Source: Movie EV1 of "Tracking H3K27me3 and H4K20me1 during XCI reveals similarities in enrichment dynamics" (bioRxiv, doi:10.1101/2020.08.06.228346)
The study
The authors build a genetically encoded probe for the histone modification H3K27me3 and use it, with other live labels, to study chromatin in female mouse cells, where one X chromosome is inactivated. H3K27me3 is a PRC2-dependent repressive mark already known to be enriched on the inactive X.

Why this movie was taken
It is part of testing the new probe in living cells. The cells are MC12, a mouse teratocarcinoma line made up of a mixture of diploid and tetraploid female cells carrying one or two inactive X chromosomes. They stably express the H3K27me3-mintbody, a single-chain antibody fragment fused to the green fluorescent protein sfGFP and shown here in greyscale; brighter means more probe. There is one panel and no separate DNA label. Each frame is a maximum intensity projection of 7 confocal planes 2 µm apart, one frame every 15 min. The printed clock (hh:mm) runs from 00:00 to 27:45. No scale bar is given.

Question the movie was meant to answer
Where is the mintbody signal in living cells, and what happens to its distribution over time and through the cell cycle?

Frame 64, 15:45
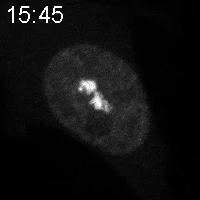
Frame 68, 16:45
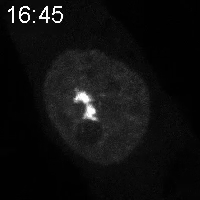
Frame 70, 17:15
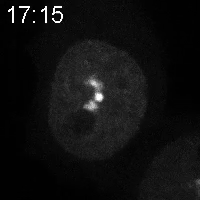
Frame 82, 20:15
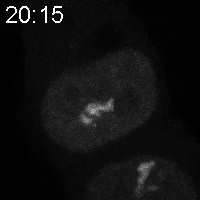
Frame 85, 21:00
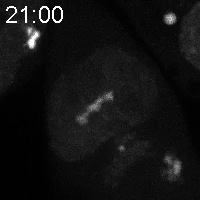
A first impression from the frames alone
A long bright phase of the Xi signal ends within about an hour, roughly 6.5 h before mitosis. Seen: the territory is saturated at 18:00. By 19:00 its brightness is about half and its total signal about a third (Note 14), while the nuclear haze is steady and the nucleolus stays clear. The bright state had lasted about 9 h, and the full level is not regained before division, despite a partial recovery at 22:15. Chance depth jitter should not keep one level for hours and then hold another. Established: Xi replicates in S phase, and new nucleosomes lack H3K27me3 at first. Inference: the drop may mark Xi replication, or a change that lowers probe access such as loosening along the viewing axis, Xist or PRC1 reorganisation, or a competing H3K27me3 reader. Replication alone should halve density without removing total signal, so simple dilution does not explain it. Lasting displacement in depth, and clipping of the bright pixels before the drop, are the main alternatives.

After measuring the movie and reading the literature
Inactive X mark signal halves before cell division
In one living mouse cell, the glow marking the silenced X chromosome climbs for hours, roughly halves within about an hour some 6.5 hours before division, and stays low; dilution of the mark when that chromosome is copied would fit but was not tested, and a change in shape or depth could equally explain it.

What cannot be said comes first. No S-phase marker, Xi DNA reference or fine z-stack exists here, so the cause of this fall was not tested, and it rests on 1 of 1 cells followed to mitosis.

The inactive X (Xi) carries dense H3K27me3, so a probe for the mark shows it as a bright territory. In this cell the territory is moderate for about 8 h, climbs, holds a bright plateau, then falls and stays low until mitosis at about 25:00.

The fall is real in the pixels. Brightness above the nuclear haze goes 217, 213, 190, 112, 88, 113 over frames 73-78. 30 of 30 plateau frames (46-75) lie at 164 or higher and 25 of 25 later frames (76-100) at 113 or lower; the step into frame 76 is the largest one-frame fall in frames 1-100. Haze, cytoplasm and background do not move, edges stay sharp, and another Xi saturates later, so bleaching, gain and gross defocus are unlikely. Clipping hides the start: less saturated pixels decline over about five frames.

The first reader argued that dilution by replication would keep total signal, so dilution fails. But a maximum projection of planes 2 um apart contains no total. Peak density about halves while the adaptive outline barely changes (308 to 315 px), which dilution gives if the copied chromosome grows in depth.

Dilution (about 40%) is an inference from known biology: parental H3K27me3 is shared between daughter strands and refilled mainly in the next G1, and the mouse Xi copies itself in about 80 min, rapidly and uniformly.

Depth is as likely (about 40%). With 2 um steps, a territory 2 um thick or less can lose half its peak between planes (simulation). The movie shows such falls: frame 70 dips and recovers at once, and a mitotic neighbour's Xi drops from 189 to 108 in one interval. Haze texture dips slightly with the step, and the nucleus had spread beforehand. Against depth, 25 of 25 frames never return to the old level. Blocked probe access is possible, since S28 phosphorylation blocks this probe, but the Xi stays bright in mitosis.

The source paper uses this movie only to show tracking, and Figure 1C starts at 24:45. Its other figures and the Expanded View images were not viewed; their legends and text were searched. EV2 and EV3 cannot test the fall. H3K27me3 Fabs tracked Xi replication timing earlier, in a paper I could not open. Finer stacks with a PCNA label in many cells would decide it.

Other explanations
1. Depth sampling or Xi/nuclear flattening, about 40%, equal to the leader. FOR: planes 2 um apart; in my simulation a body 2 um thick loses about 40-50% of its peak depending on plane position, a 1.5 um body more, a 3-4 um body 0-22%. Frame 70 and the mitotic neighbour (83-84) show 40% falls without lasting change. The nucleus spread from about 7,500 to 9,700 px over 14:30-16:30 while haze fell, as fewer planes inside it would give. A stable stage focus could hold a bad offset for hours. Haze texture dips with the step and rose with the earlier climb. A clear nucleolus is not proof of good coverage: in a maximum projection nucleoli look clearest when few planes cross the nucleus. AGAINST: spreading ended 2 h before the fall; Xi and edge sharpness unchanged; 25 of 25 later frames never return to the bright range.
2. Lower probe access or binding (H3S28 phosphorylation, competing reader, Xist/PRC1 change), about 12%. FOR: S28ph blocks this probe. AGAINST: the Xi stays bright in mitosis, when S28ph is expected (established knowledge). Not tested.
3. Active demethylation or PRC2 loss, about 3%: nothing specific supports it.
4. Bleaching, exposure or contrast change, below 2%: haze, cytoplasm and background constant; another Xi saturates later.
5. Clipping: real, but makes the fall look smaller. The rest is unassigned.

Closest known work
Nearest opened: PMC6202308: H3K27me3 on newly replicated DNA is recycled parental mark, restored mainly after mitosis. Same expected halving; sequencing of populations, not live Xi. Left as new: only a live trace on one Xi in one cell, if the cause is replication.
PMC12052206 (opened): states H3K27me3 is diluted two-fold per replication, then restored; no live Xi in passages read.
PMC11514477 (opened): live PCNA movies; Xi replicates synchronously for about 80 min in mid S; H3K27me3 marks replicating Xi. Same timescale; no live mark intensity in passages read.
PMC10442229 (opened): Xi replicates rapidly and uniformly in late S; no mark imaging in passages read.
PMC4522274 (opened): review saying H3K27me3 Fabs let its authors track location and replication timing of the Xi in living cells (Hayashi-Takanaka 2011). Closest assay. The 2011 paper could not be opened (id recalled from memory), so whether it already reports the fall is UNKNOWN.
PMC6484225 (opened): Xi relocates at replication; no live intensity trace in passages read.
PMC8491620 (opened): probe review, no such result in passages read.
PMC7926250 (opened): published source paper, no such analysis found.

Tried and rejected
- Gain or bleaching: rejected (steady haze, background, cytoplasm; another Xi saturates in frames 85 and 88).
- Gross defocus: not supported at frames 73-77 (edge and Xi sharpness nearly unchanged); nuclear edge contrast declines later (0.11 to about 0.08 by frames 86-90).
- Haze texture as a focus gauge: correlates with Xi brightness over frames 20-60 (rho 0.83) but not frame to frame (diff rho 0.22, p 0.16), nor over 60-82 (rho 0.29, p 0.18); inconclusive, leaning towards the depth rival for the earlier rise. The rim-width measure failed (nan).
- True integrated signal: impossible from 2 um spaced maximum projections.
- Neighbour as replicate: edge-cut, not counted.
- EV2 and EV3 as controls: spot counts made but do not address an established Xi.
- Segmentation merges the neighbour in frames 3, 5, 18 and is unreliable in frames 105-112; not used for the claim.

